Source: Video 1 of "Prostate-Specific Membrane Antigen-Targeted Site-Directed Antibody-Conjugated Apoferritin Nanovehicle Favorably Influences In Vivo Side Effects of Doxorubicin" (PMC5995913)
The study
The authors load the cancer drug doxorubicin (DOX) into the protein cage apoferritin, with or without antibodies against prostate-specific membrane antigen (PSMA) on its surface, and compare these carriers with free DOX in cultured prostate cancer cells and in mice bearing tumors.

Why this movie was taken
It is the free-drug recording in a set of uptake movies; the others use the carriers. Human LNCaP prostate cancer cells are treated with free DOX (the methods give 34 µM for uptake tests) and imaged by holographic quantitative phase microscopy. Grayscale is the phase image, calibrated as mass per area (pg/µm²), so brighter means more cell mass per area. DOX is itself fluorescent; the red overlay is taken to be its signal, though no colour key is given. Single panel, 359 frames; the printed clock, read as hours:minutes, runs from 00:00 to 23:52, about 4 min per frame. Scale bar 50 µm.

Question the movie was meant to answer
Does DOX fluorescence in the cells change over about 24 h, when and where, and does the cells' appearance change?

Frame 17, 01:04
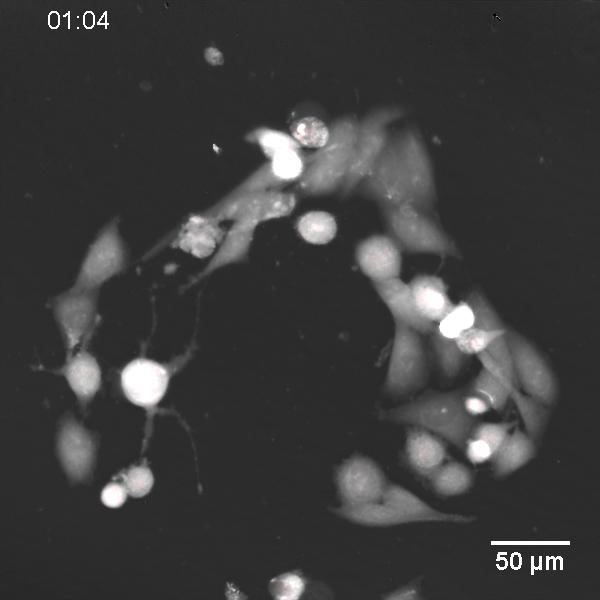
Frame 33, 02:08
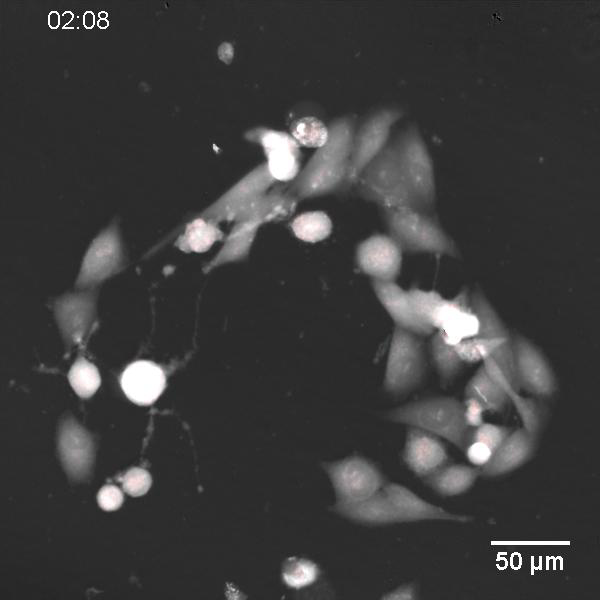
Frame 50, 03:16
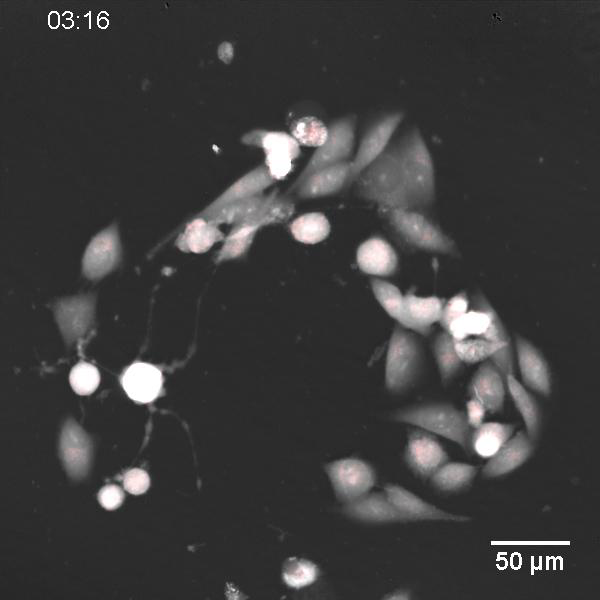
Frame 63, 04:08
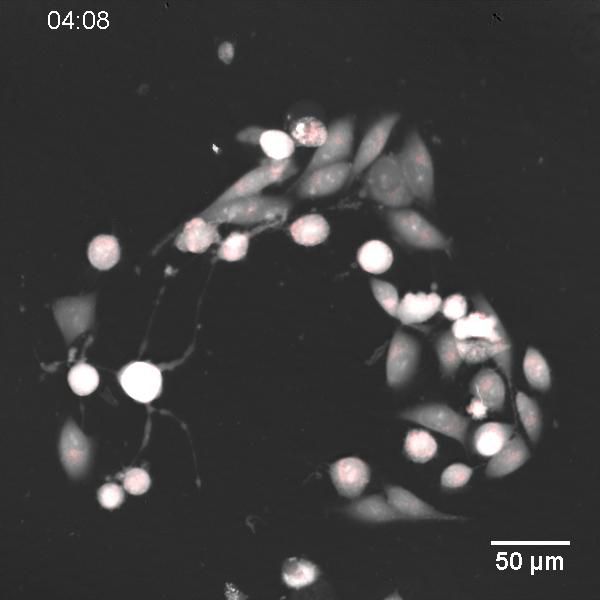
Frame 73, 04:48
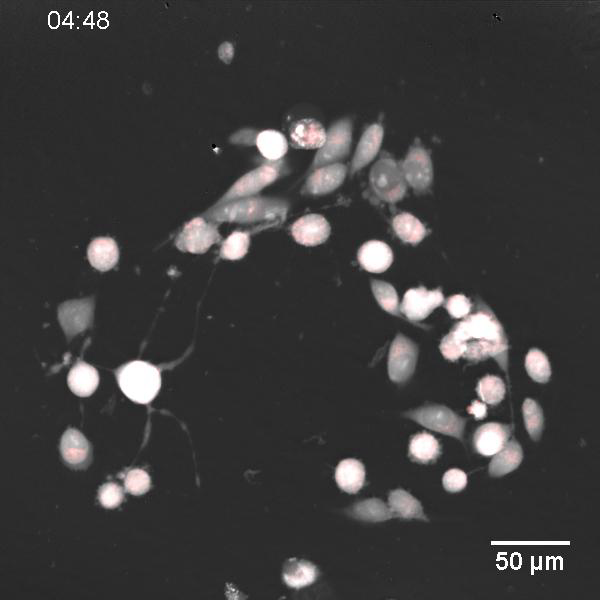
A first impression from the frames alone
Cells lose adhesion almost together, before most of the visible DOX has arrived. Frames: most attached cells withdraw their tips and round up between about 01:04 and 06:48, many within 03:24-05:24, and none visibly divides. By the notes, total DOX signal at 06:48 is only about a fifth of its final value. Established knowledge: topoisomerase II poisoning usually kills over many hours and often through cell-cycle arrest, so a field-wide collapse within 4-6 h is fast. Inference: a small or quenched early drug pool may suffice, DOX may act first on membrane, mitochondria or redox balance, or a shared trigger such as light on a photosensitising drug or a medium change may synchronise the cells.

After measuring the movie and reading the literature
Drug-treated cancer cells round up within hours
In one field of prostate cancer cells given a high dose of free doxorubicin, 27 of 41 followed cells shrank and rounded, half-way at 2.1 to 5.5 hours, but the paper already reports this timing, and its raw images show that the movie's overlay hides much of the drug already inside.

The key tests (untreated cells, drug without excitation, excitation without drug, dose series, a death marker) cannot be run from these files. The cause is therefore inferred.

What is seen: in the single free-drug field, 27 of 41 tracked LNCaP objects shrank by more than 30%, half-way at a median of 3.5 h (range 2.1-5.5), and covered area at 5.4 h was about 0.72 of its 1 h value at two thresholds. Fourteen did not shrink that much, several being compact already. Neighbours did not round together (p=0.79), so the synchrony is loose. None detached: 48 of 48 outlined cells kept mass in place to 24 h. Later, 32 of 41 lost more than 30% of their phase signal, with pale blisters, which looks like lysis.

The claimed lag behind the drug is partly display. The overlay gives 8-16% of final red at 3.4-5.4 h and 20% at 6.8 h, but it shows no measurable red in two-thirds of cell pixels at 3.3 h, and its 2 h/20 h ratio is 4% where the published bars give about 13%. The paper's raw red image of this same field at 2 h shows bright signal in most cells. Drug was plainly inside before most cells rounded, although most total fluorescence came later.

As to cause, 0 of 4 carrier movies collapse field-wide before 7 h, although a few cells in Video 4 round by 5-7 h and Video 2's area measure is confounded by background. This speaks against handling shock or light alone, and for freely available drug. A per-cell load threshold failed: redder cells round sooner (rho -0.50, n=19), but the link vanishes once phase is controlled (partial -0.02), and red at rounding differs between movies. Fast rounding itself is known: label-free holography found doxorubicin rounding from 4 and 5 h in HeLa and H9c2 cells without excitation light, and 5 uM contracted a HeLa cell within 3 h. Light could still contribute, since doxorubicin is photosensitising. The molecular target cannot be told.

The source paper states shrinkage from 1 h and budding from 4 h for this movie and plots the fluorescence. The finding is ordinary high-dose toxicity, already reported. What remains is a caution for this movie: fluorescence gained after about 7 h was gained largely by cells that had already collapsed.

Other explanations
1. Light acting on DOX as main cause, about 14%. For: DOX plus 24 mW/cm2 white light for 30 min is more toxic in other cells; carrier cells hold less red early, so their delay does not exclude it. Against: 4-5 h onset in other cells without excitation light. Untested here; dose of light not stated.
2. Shared handling, temperature or medium shock, about 5%. For: large first-frame jump, some cells already rounding within 1-2 h. Against: 0 of 4 other movies collapse before 7 h; no neighbour synchrony (p=0.79).
3. Different cell state or density in this field, about 6%. For: only one free-drug field; some cells already round or red at time 0. Against: Videos 3 and 4 are also sparse and mostly spread to about 10 h.
4. Display artefact, a separate question about 'before most of the visible DOX has arrived': largely true early on. Published bars still put most signal after 10 h. DNA-bound quenching is possible: nuclear DOX lifetime falls within 2 h in HeLa; not tested here.

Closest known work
Nearest: PMC3894694 (opened), digital holographic time-lapse of HeLa and H9c2 with doxorubicin, round phenotype from 4 h and 5 h. Same drug, kind of method and onset; differs in cell line and has no DOX fluorescence. What is left as new: only the per-cell timing in LNCaP and the caution about reading late red as live uptake; no new biology.
PMC12384366 (opened): 5 uM DOX, HeLa, spikes from 80 min, contraction by 180 min; no control group.
PMC4372376 (opened): same Brno department, holography separates apoptosis from oncosis in PC-3 with plumbagin; says high doses of drugs including doxorubicin typically give oncosis morphology.
PMC4629133 (opened): DOX-induced PARP1-dependent necrosis with swelling in HK-2 cells; mostly 24-72 h readouts.
PMC9913797 (opened): light enhances DOX toxicity. PMC11279636 (not opened; abstract): blue light plus DOX, HepG2.
PMC3445590 (opened): nuclear DOX lifetime falls within 2 h in HeLa.

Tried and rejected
Per-cell drug load as predictor of rounding time: rejected after controlling for phase (partial -0.02, n=19). Common red threshold across movies: not supported. Spatial wave or neighbour synchrony: none (p=0.79). Frame duplication or splicing: none. Detachment: rejected (48 of 48 stay). Hand-placed cell seeds were misplaced and their table discarded; a check crashed and was rerun as a check. Absolute red between movies not trusted: gain-like jumps late in Video 2 and near 16 h in Video 5. Saturation prevents true dry mass in rounded cells.

